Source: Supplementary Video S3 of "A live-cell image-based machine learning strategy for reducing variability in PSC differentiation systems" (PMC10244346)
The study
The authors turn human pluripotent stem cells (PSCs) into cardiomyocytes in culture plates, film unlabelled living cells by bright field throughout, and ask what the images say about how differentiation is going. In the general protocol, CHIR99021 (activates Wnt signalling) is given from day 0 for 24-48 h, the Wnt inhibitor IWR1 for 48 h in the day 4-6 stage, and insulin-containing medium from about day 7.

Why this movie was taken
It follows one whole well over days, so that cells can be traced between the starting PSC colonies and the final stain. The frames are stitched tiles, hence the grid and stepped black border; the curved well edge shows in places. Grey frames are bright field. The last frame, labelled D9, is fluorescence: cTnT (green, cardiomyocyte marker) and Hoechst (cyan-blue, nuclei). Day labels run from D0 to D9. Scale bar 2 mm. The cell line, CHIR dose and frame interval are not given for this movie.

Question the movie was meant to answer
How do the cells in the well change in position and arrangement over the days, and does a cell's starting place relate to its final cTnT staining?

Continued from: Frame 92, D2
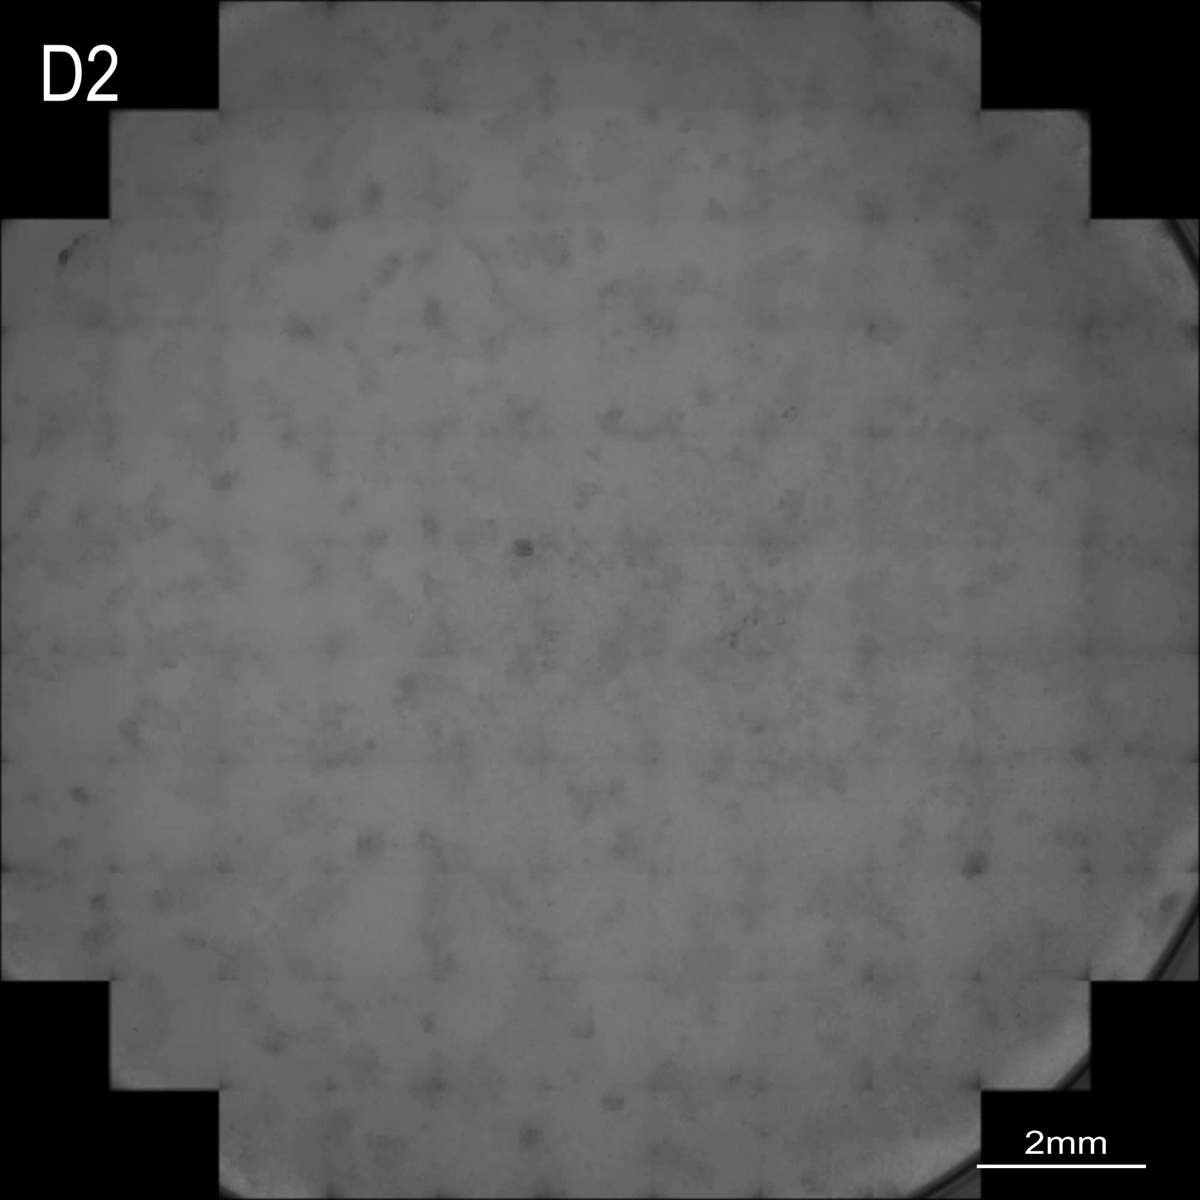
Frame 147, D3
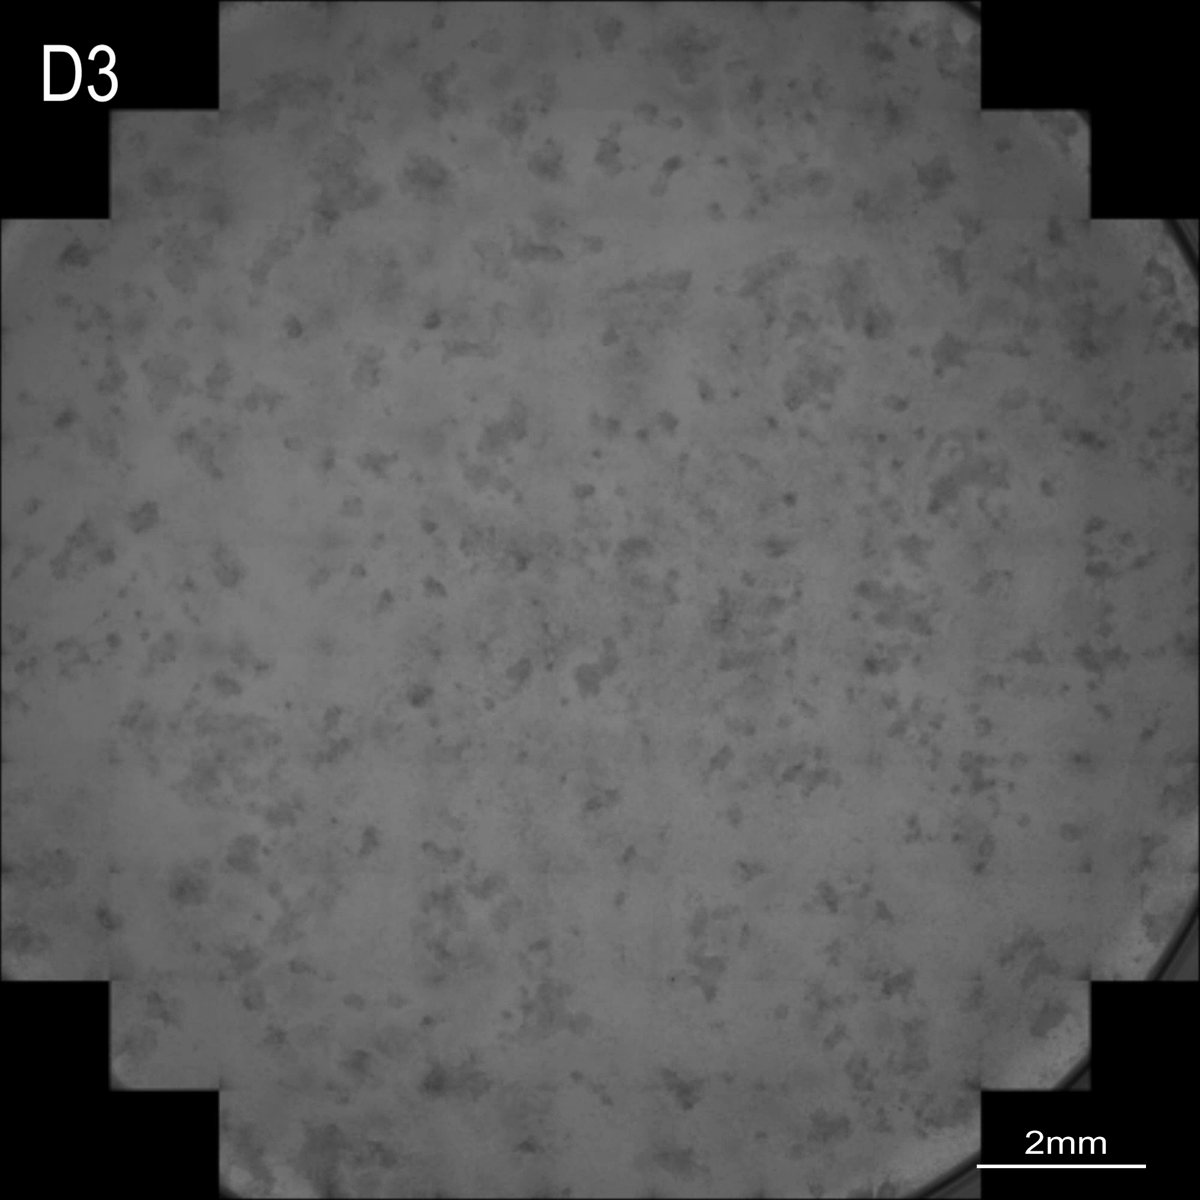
The mesoderm-stage layer is probably condensing, with cells packing into thick local aggregates while thinner cover remains between them. Dark patches that were faint and sparse at the end of D2 become more numerous and better defined across the well, densest right of centre and sparser on the left. Many are about 0.1-0.5 mm wide, so each holds many cells. Unlike the earlier abrupt steps, the change builds over much of the interval, and several faint patches compact or darken close to where they were, which favours local gathering, piling up and division over long-distance migration. Once CHIR is gone, mesoderm-like cells are known to re-adhere through N-cadherin, which could support this. Some of the smaller clumps may instead be dying or loose cells collecting on top, and recovering focus could add contrast.

The patches form almost only on former colony ground: they cover about 12% of it but less than 1% of the sites that were gaps at D1. The old colony geometry therefore still organises the layer, with crowded, layered cells where colonies stood and thinner cells where gaps have filled. Aggregates also remodel: the compact central clump loosens into a diffuse patch, and the lower-right patch fades, so it was probably cells or debris rather than a plate mark. Fate cannot be read.

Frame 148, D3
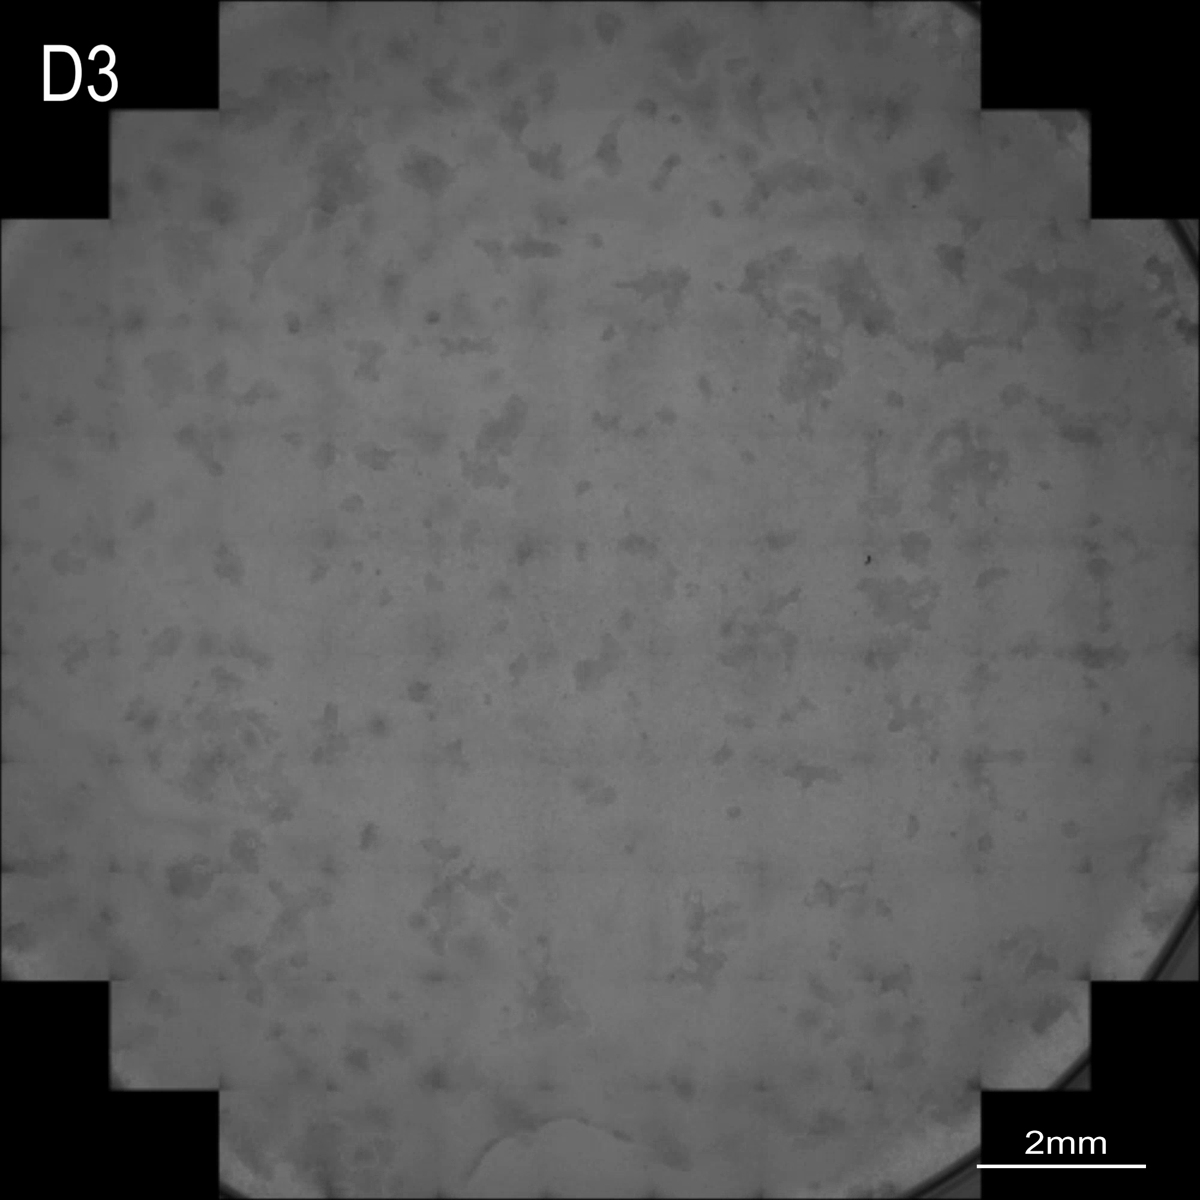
The cell layer has probably shed much of the loose material lying on it, exposing flatter, attached structure beneath. Many small, crumbly clumps present earlier, especially through the central and right-central well, are gone or paler, so those were probably loose or dying cells. Larger patches, including the elongated one above centre and several at upper right, stay in place but now have smoother interiors and crisper, angular edges. Loss of debris through a medium change, as at earlier steps, fits this better than cells migrating away; sharper focus may also help.

The lasting patches are probably thicker or differently packed groups of mesoderm-like cells. Bare floor looked paler than cells at D1, whereas these patches are darker than the layer around them, and they lie off the old gap sites. Newly opened thin areas remain possible, because focus can reverse bright-field contrast. The smooth arc near the lower well edge could be a lifted sheet margin or a bubble. The larger patches remain usable landmarks, but say nothing yet about cardiac fate.

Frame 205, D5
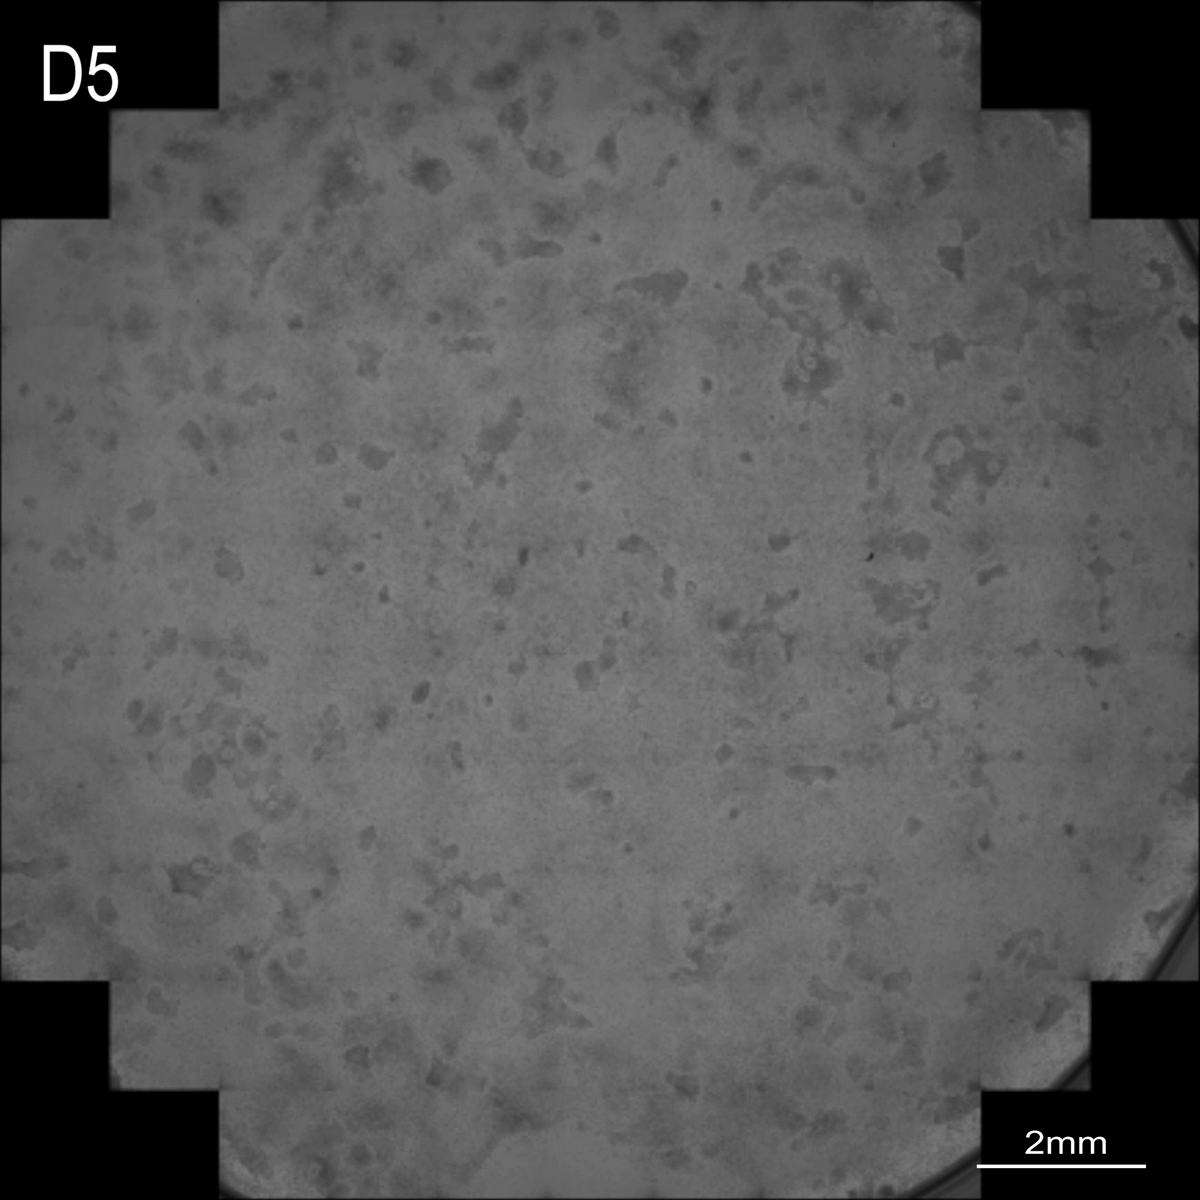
The layer is probably remodelling locally while it stays anchored to the floor. Over D4 the patches hold their positions while ragged outlines become smoother: many small ones round up, and several larger ones narrow but keep arms and corners. In the upper right, rounded pale islands emerge within dark patches, leaving ring-like forms. Such smoothing suggests tension and cell-cell adhesion pulling margins taut. The patches are probably compact or layered groups rather than bare floor, since they are darker than the layer and lie mostly outside the D1 gap sites, although their flat, even interiors keep thin areas possible.

Diffuse dark areas build steadily at upper left and above centre, and the sheet between grows more granular. That fits cells dividing, packing and layering, although debris or focus could add to it. The smooth lower arc gives way to an angular pale area, perhaps a sheet margin that shifted.

D4-6 is the protocol's IWR1 stage, when mesoderm can progress toward cardiac progenitors, but no cardiac identity is visible. Landmarks carry through from D3 to D5, so large-scale mixing looks limited here.

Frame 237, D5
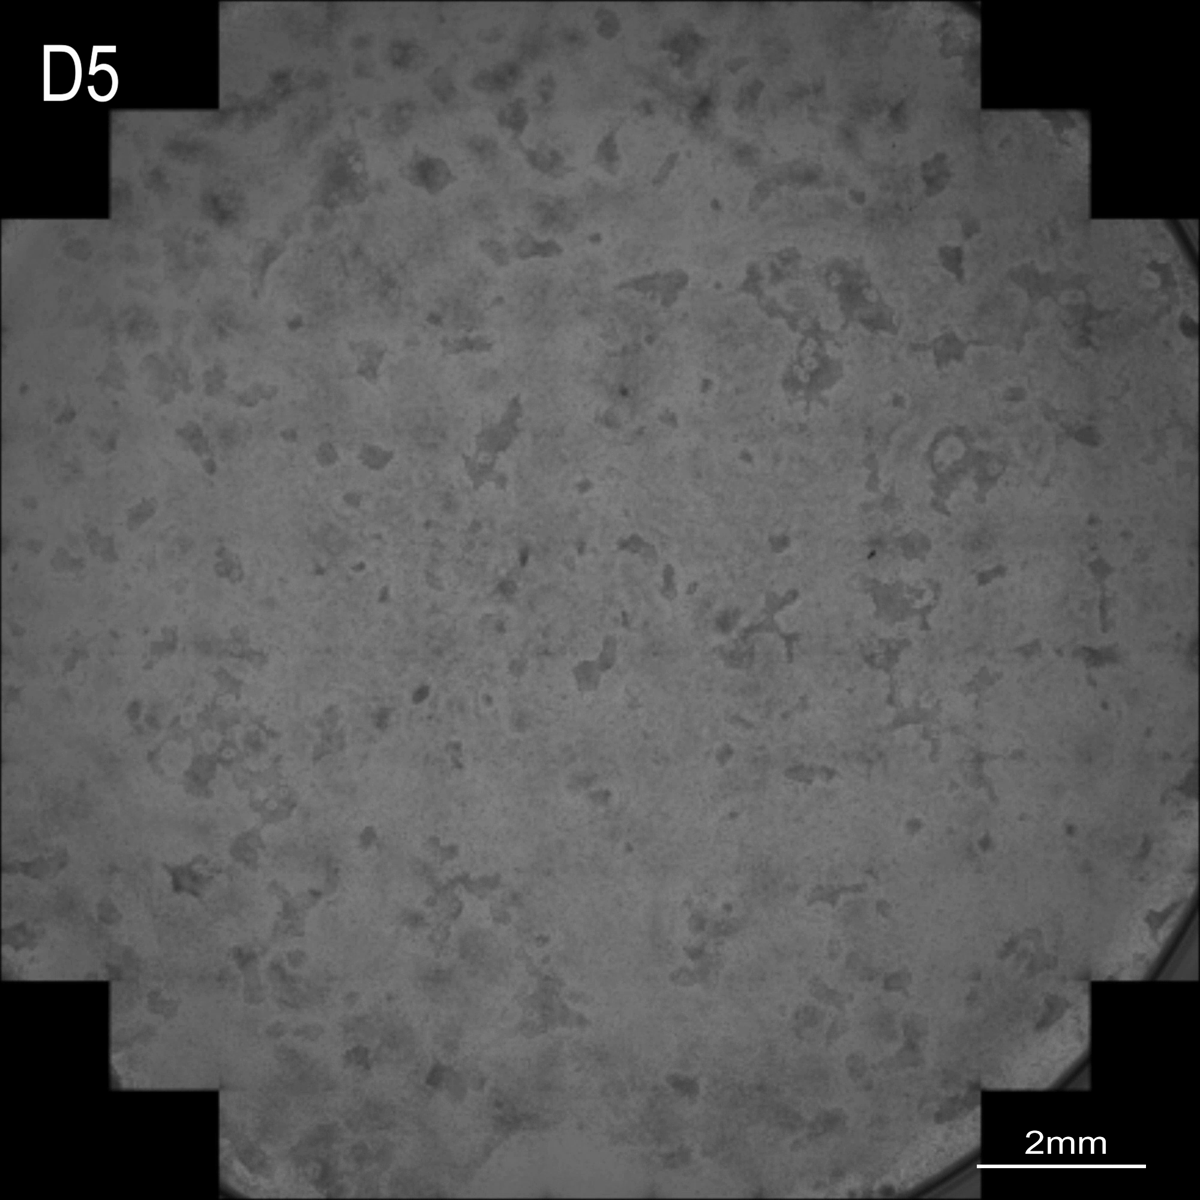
The layer is still reshaping its patches in place, probably as cells around them spread, pack and pull on shared margins. The change is slow, without the abrupt steps of D2. Right of centre, a lumpy patch becomes a branched figure with concave sides and thin arms. Above centre another tapers to a point, and at upper right one keeps drawn-out corners.

Tension between anchored corners of thick tissue would leave such pointed, concave shapes. Convex cell fronts closing round a thin area would do so too, but the patches' darkness and their place on former colony ground make that less likely. Paler areas also replace parts of several dark, rounded patches at lower left, where cells may be thinning or spreading, though a focus change could do this. The diffuse darkening above centre weakens, so some of it was probably loose material or transient layering.

Most landmarks stay put, so neighbourhoods remain traceable at this scale during the IWR1 stage. Individual cells could still be mixing unseen, and cardiac identity remains unreadable.

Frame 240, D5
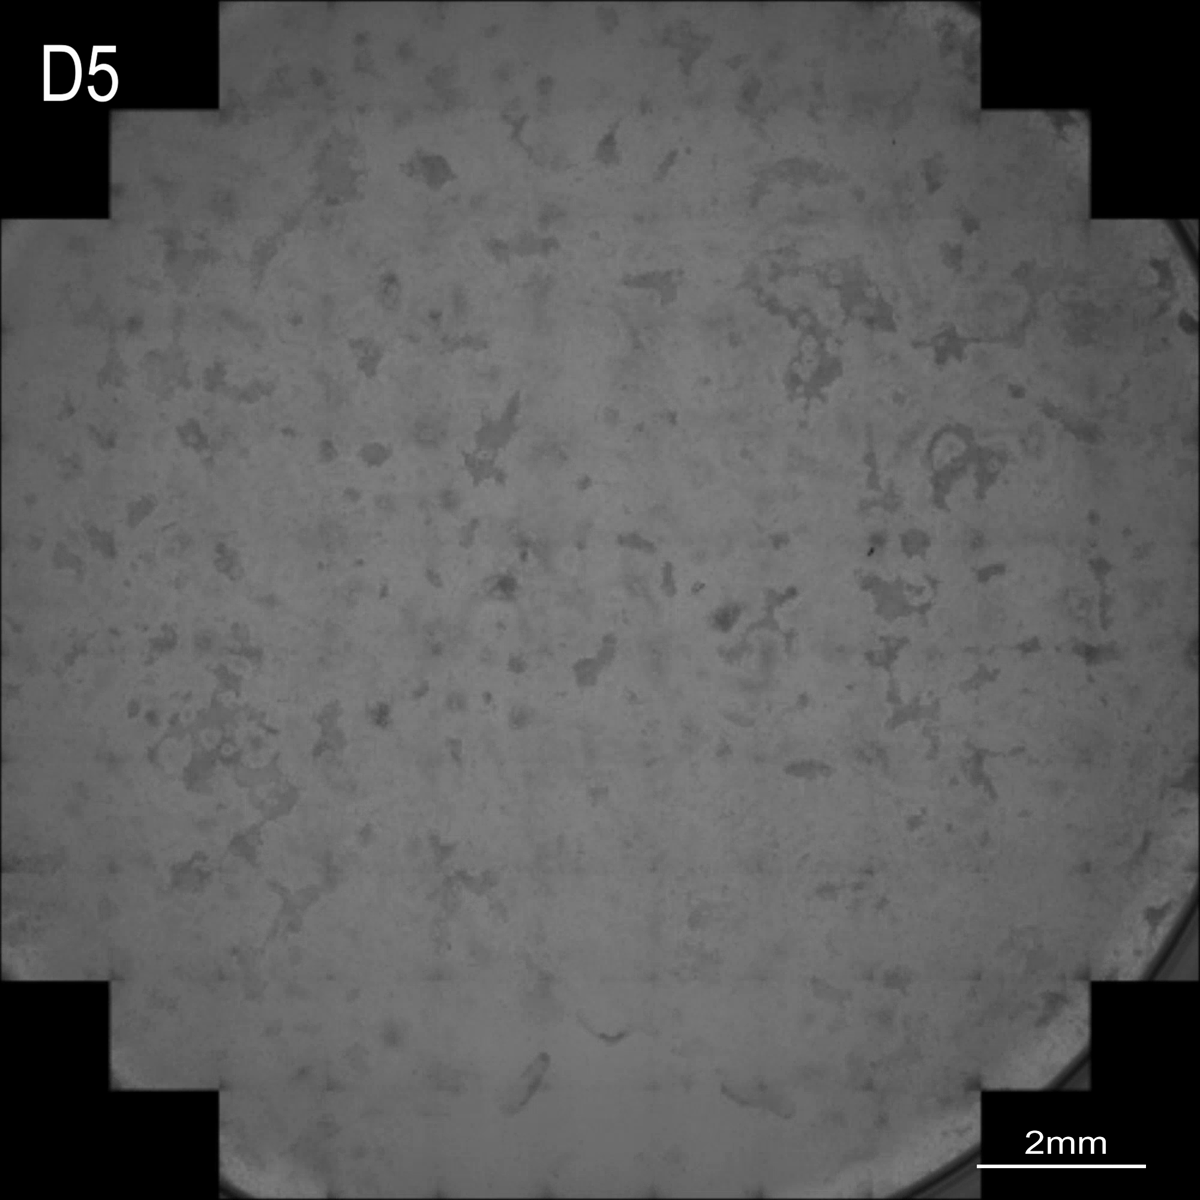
The attached layer stays in place while much of what lies over it is probably cleared or rearranged. The layer first holds still, then everything changes in one step, too abrupt for migration across the well. Diffuse dark material along the upper margin and many clumps in the lower well disappear or fade. Yet the branched figure right of centre, the tapered patch above centre and the ringed patches at upper right keep their shapes. A medium exchange during the IWR1 stage would fit, removing dead or loose cells, but a focus change could also blur lower structures.

Near the lower edge, a thin arc and two elongated strips appear where none were visible. They may be folded or lifted sheet, or drifting debris.

At lower left, patches whose parts had turned paler are flat and dark again, with small pale islands, so the paler look there was probably optical or overlying material rather than lasting thinning. Landmarks still link neighbourhoods across this step, more securely in the upper and middle well than below.

